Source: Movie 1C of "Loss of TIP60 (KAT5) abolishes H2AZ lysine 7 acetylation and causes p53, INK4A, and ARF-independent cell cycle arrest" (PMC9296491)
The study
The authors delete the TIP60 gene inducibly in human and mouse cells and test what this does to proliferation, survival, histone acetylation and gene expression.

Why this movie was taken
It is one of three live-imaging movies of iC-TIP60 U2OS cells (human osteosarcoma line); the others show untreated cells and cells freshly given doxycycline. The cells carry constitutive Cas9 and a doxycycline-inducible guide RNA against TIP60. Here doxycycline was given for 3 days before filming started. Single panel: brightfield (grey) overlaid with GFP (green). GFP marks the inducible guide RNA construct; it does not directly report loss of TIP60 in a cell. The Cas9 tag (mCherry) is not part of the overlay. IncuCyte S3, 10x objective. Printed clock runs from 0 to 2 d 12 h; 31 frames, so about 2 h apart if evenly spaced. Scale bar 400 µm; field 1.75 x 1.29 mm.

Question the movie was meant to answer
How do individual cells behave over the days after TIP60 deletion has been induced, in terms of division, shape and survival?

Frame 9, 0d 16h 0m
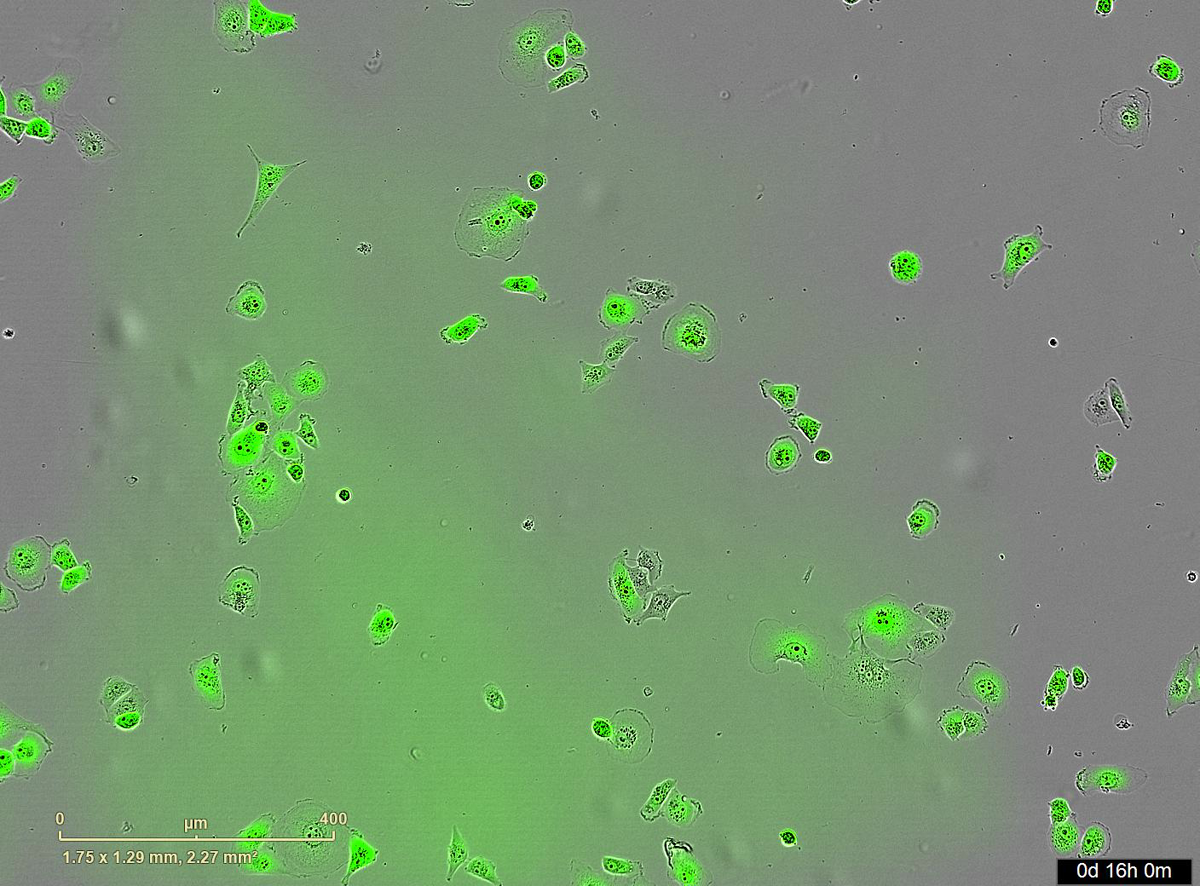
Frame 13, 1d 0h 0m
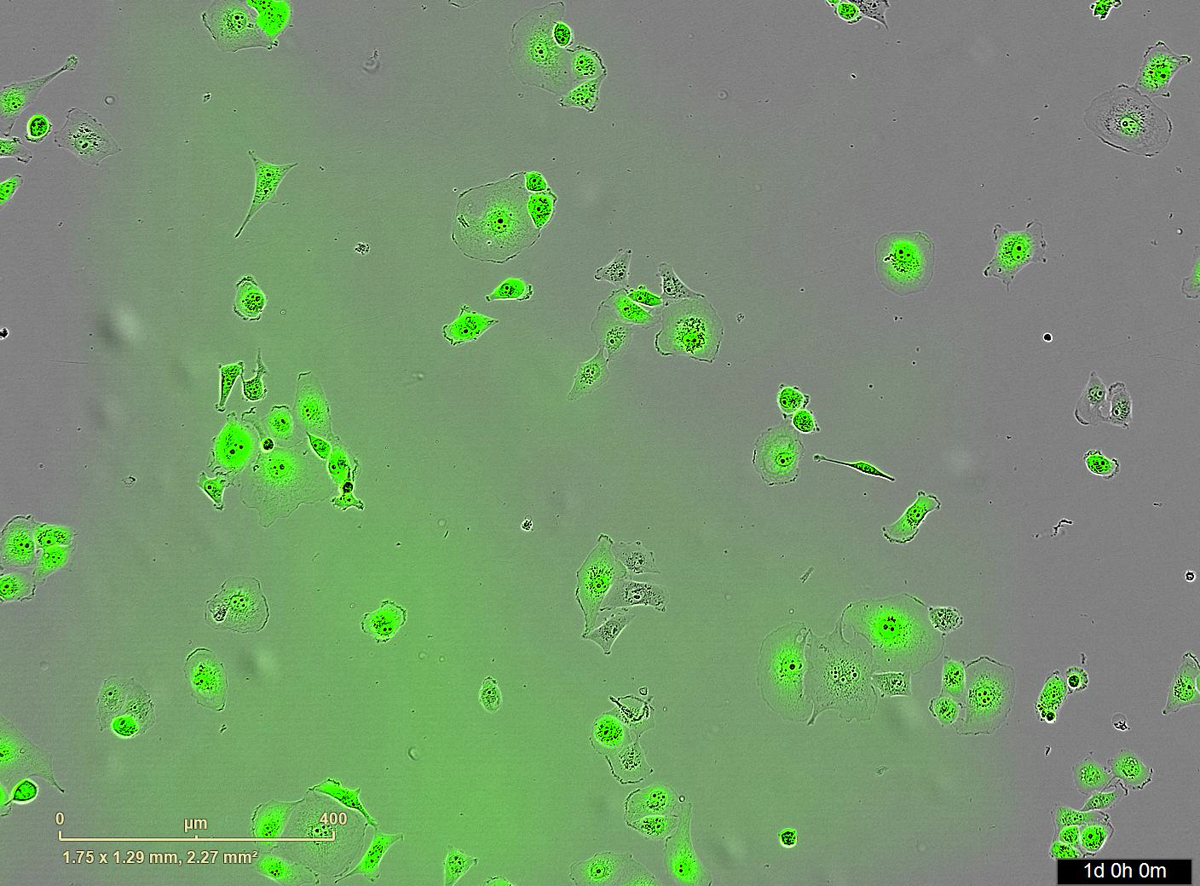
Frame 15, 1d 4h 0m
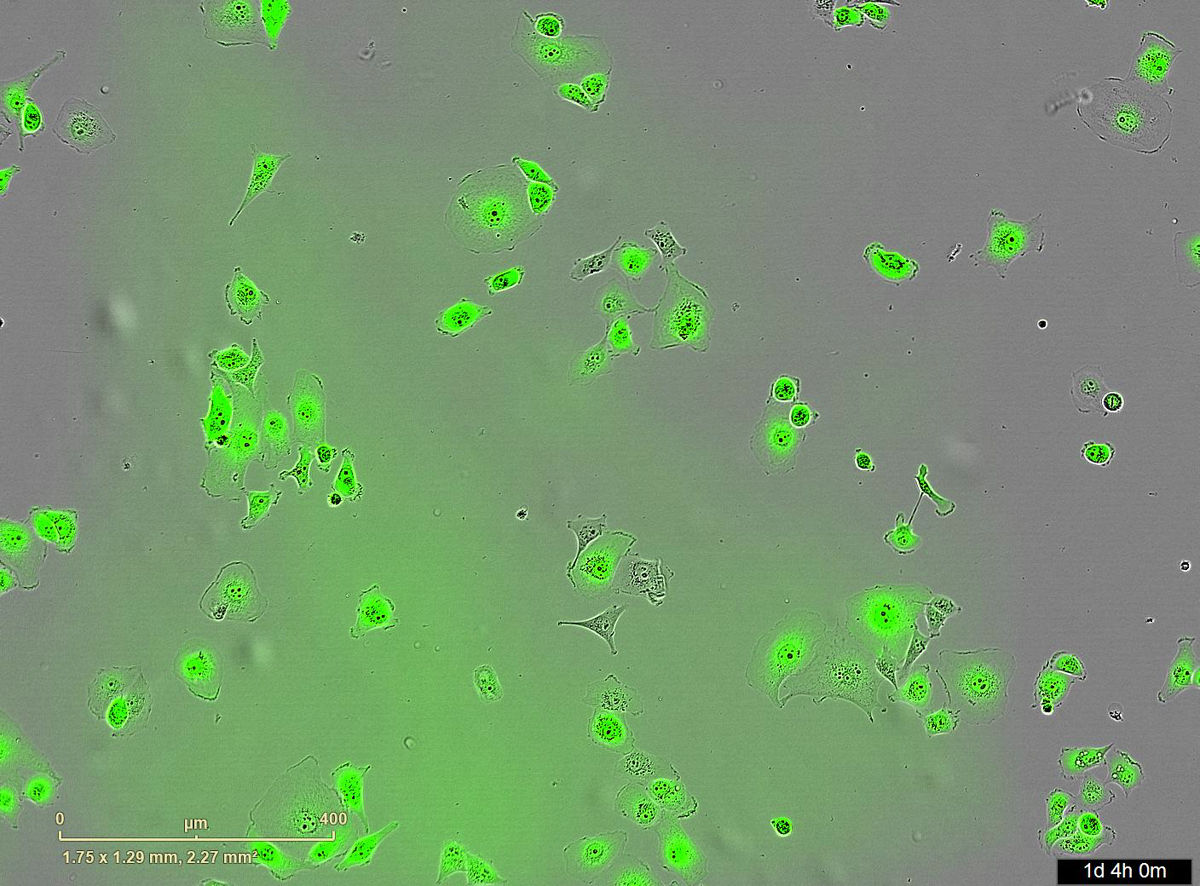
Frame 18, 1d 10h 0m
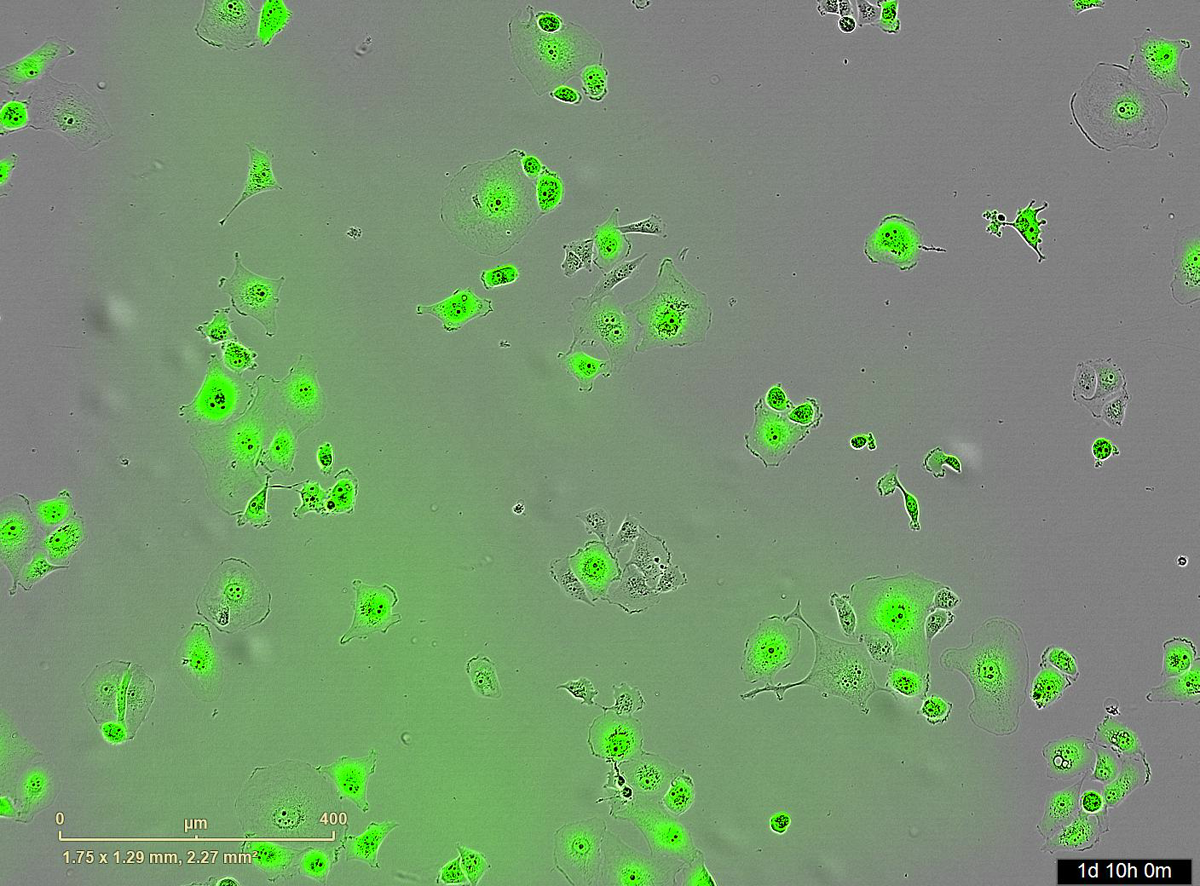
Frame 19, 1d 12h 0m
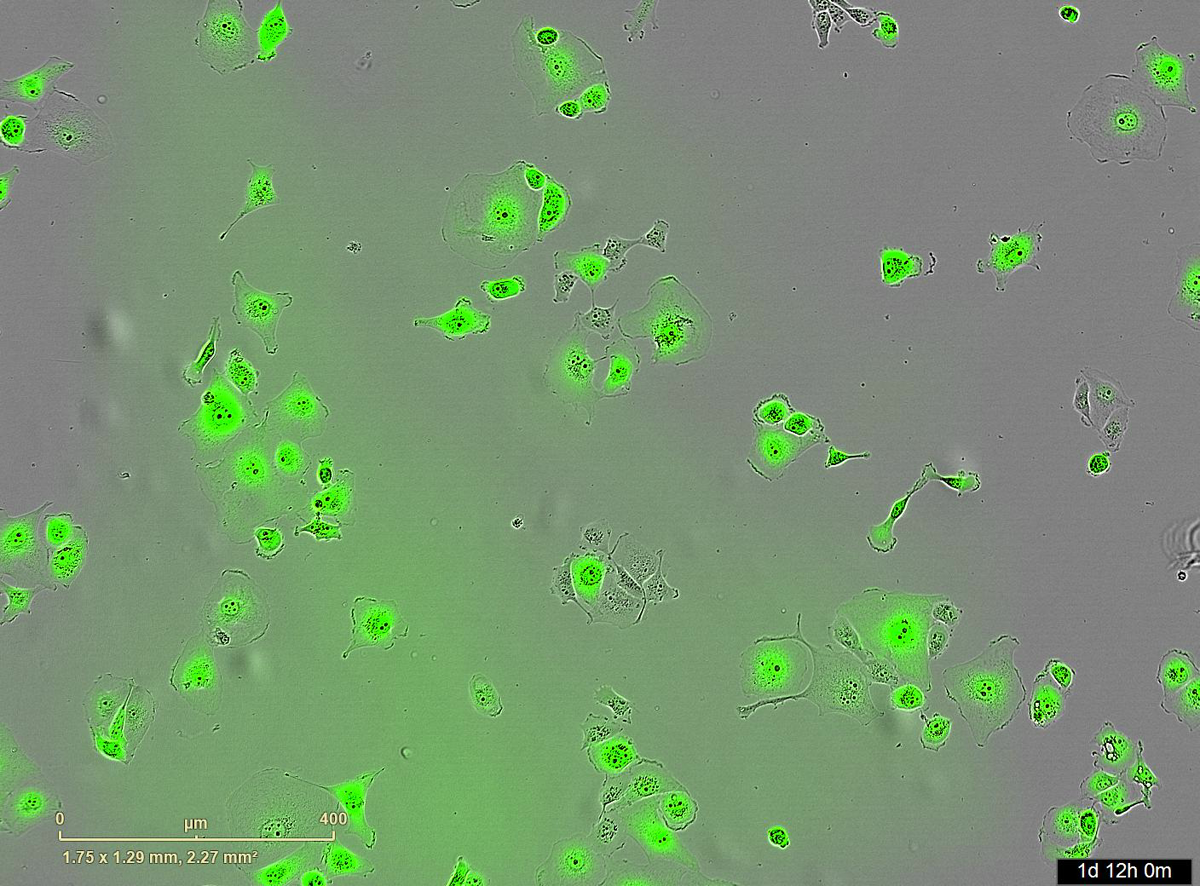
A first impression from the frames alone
Paired cells stop together: both daughters of an early division appear not to divide again for about 48 h. Seen: a cell rounds at 10 h and gives two daughters. Both appear to remain single, spread and GFP-positive to 60 h, although crowding makes 2 h tracking imperfect. A second adjacent bright pair, whose kinship is uncertain, also stays as two enlarging cells for about 54 h. Untreated cells double in 20 h or less. Inference: matching sister fates suggest the decision is inherited from the mother, as expected if she was already edited and her remaining TIP60 or acetylated chromatin was diluted below a threshold by one last division. This tests a protein-dilution model better than population counts. Inherited size, damage or p21 would look alike.

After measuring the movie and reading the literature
Some sister cells stop together, others do not
After the TIP60 gene was targeted, the two daughters of one early division stayed undivided for two days as described, but in 2 of 5 clearly filmed bright pairs in the same movie one sister divided again and the other did not, so these few pairs do not show that stopping is inherited from the mother.

The tests that the inheritance claim needs mostly cannot be run: no TIP60 level, no genotype, few pairs. The one that can, comparing sisters with chance, does not support it.

Human bone-cancer cells had guide RNA against TIP60 switched on for three days. The first reader saw one cell divide early and both daughters stay undivided, and proposed that stopping was decided in the mother.

The event is real. The mother is spread at 8 h, round at 10 h, two cells at 12 h; each daughter stays a single cell to 60 h. They differ in size from about 16 h on. The second pair could be either of two places: one without a filmed birth, one born at 4-6 h whose sisters stay undivided for 54 h.

As a rule it is not supported. In 2 of 5 clearly filmed bright pairs the sisters part ways. One daughter divides again at about 42-46 h while her sister stays single for 40 h; another rounds and divides at 46-48 h while her sister stays flat for 44 h. Three of five match, against 3.2 by shuffling. When most cells stop, matched non-dividers are expected.

Evidence the other way: in Movie 1B both pairs followed match, one without division and one with both dividing. One dim pair here and two untreated pairs in Movie 1A also divide nearly together. Pooling the seven bright pairs gives 5 of 7 matched against about 3.9 expected, P about 0.44. A moderate correlation remains possible.

The paper already states that most treated cells divide a last time and then arrest, and Figure S3A marks such cells in this very field. Figures 2, S2 and S5 were also viewed; none compares sisters. One cell that appears to carry its 'divided once' mark has a daughter that divides again. Another marked cell's daughters seem to rejoin into one two-nucleus body, though overlap is not excluded. One GFP-positive cell shrinks and fragments at 54-60 h, against the legend's 'no disintegrating cells'; Figure S5 finds no clear rise in death.

Nearest opened papers are the inherited-p21 sibling test and shared sister fate under cisplatin. What is left as new is a seven-pair tally.

My reading: the seen pair is an ordinary instance of the paper's result, with base rate enough to explain it (about 70%). Seen: divisions and their absence. Untested: cause.

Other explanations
1. Mother edited before her last division, TIP60 or acetylated histone diluted equally below a threshold (first reader's model). Predicts mostly matched sisters. Fits 3 of 5 pairs in 1C and 2 of 2 in 1B; D3 and D8 need uneven partition, timing or genotype. About 20% as the general rule; possible for AB alone.
2. Editing or threshold crossing separately in each daughter. Fits D3 and D8. Figure S2A shows about 80% (g1) or over 90% (g2) indels at 3 days (read by eye), so mixed genotypes are possible; untested per cell. About 40% as the cause of the unmatched pairs.
3. Mitotic damage or uneven segregation. The paper shows condensation prolonged from 25 min to 4 h 45 min with failed division. About 30% as the cause of the unmatched pairs; cannot be tested at 2 h intervals.
4. Tracking swap or missed division: under 10% for pair b, D3 and D8; about 10% for AB; higher for D12.
5. Inherited p21, damage or size: not measured. The arrest is reported as independent of p53, INK4A and ARF, which does not exclude p21 by other routes.

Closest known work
PMC9296491 (source; passages, Figs 2, S2, S3, S5 opened): same cells, same final-division result; sisters not compared.
PMC10359942 (opened, relevant passages; nearest in logic): sibling concordance as a test of an inherited inhibitor, 9 of 9 G1-group and 8 of 13 S-group pairs concordant, with p21 inherited from the mother. Differs in trigger (glucose loss).
PMC6299096 (opened, relevant passages): sisters shared fate about 80% against about 53% expected under cisplatin, not explained by simple protein production/degradation models. Fate is death or survival.
PMC5364389 and PMC3115834 (abstracts only): mother damage and p21 set daughter G1; single-cell depletion of an essential bacterial protein.
Left as new: only the small sister tally in TIP60-targeted cells (2 of 5 unmatched in 1C, 0 of 2 in 1B) and the apparent second division in a cell marked 'divided once'. Searches gave no direct match.

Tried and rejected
Swap in pair AB: views of every frame keep both cells distinct. Supposed third birth in pair b at frames 7-9: a small dark round cell appears on one sister and leaves as a spindle; only 8 h after birth, so more likely a settling cell. D5 (frames 5-6): division or settling unclear, left out. D2: sisters appear to re-fuse, left out of the tally. D7 and D13: both apparently undivided, birth or crowding uncertain, used only in the wider tally. A third area of Movie 1B (two neighbours both dividing at frames 8-9, kinship unfilmed) became too mixed to follow. Not run: GFP level against division (saturation, uneven green background); comparison with GFP-matched unrelated neighbours; a full census of all divisions. Not possible: TIP60 level or genotype per cell.

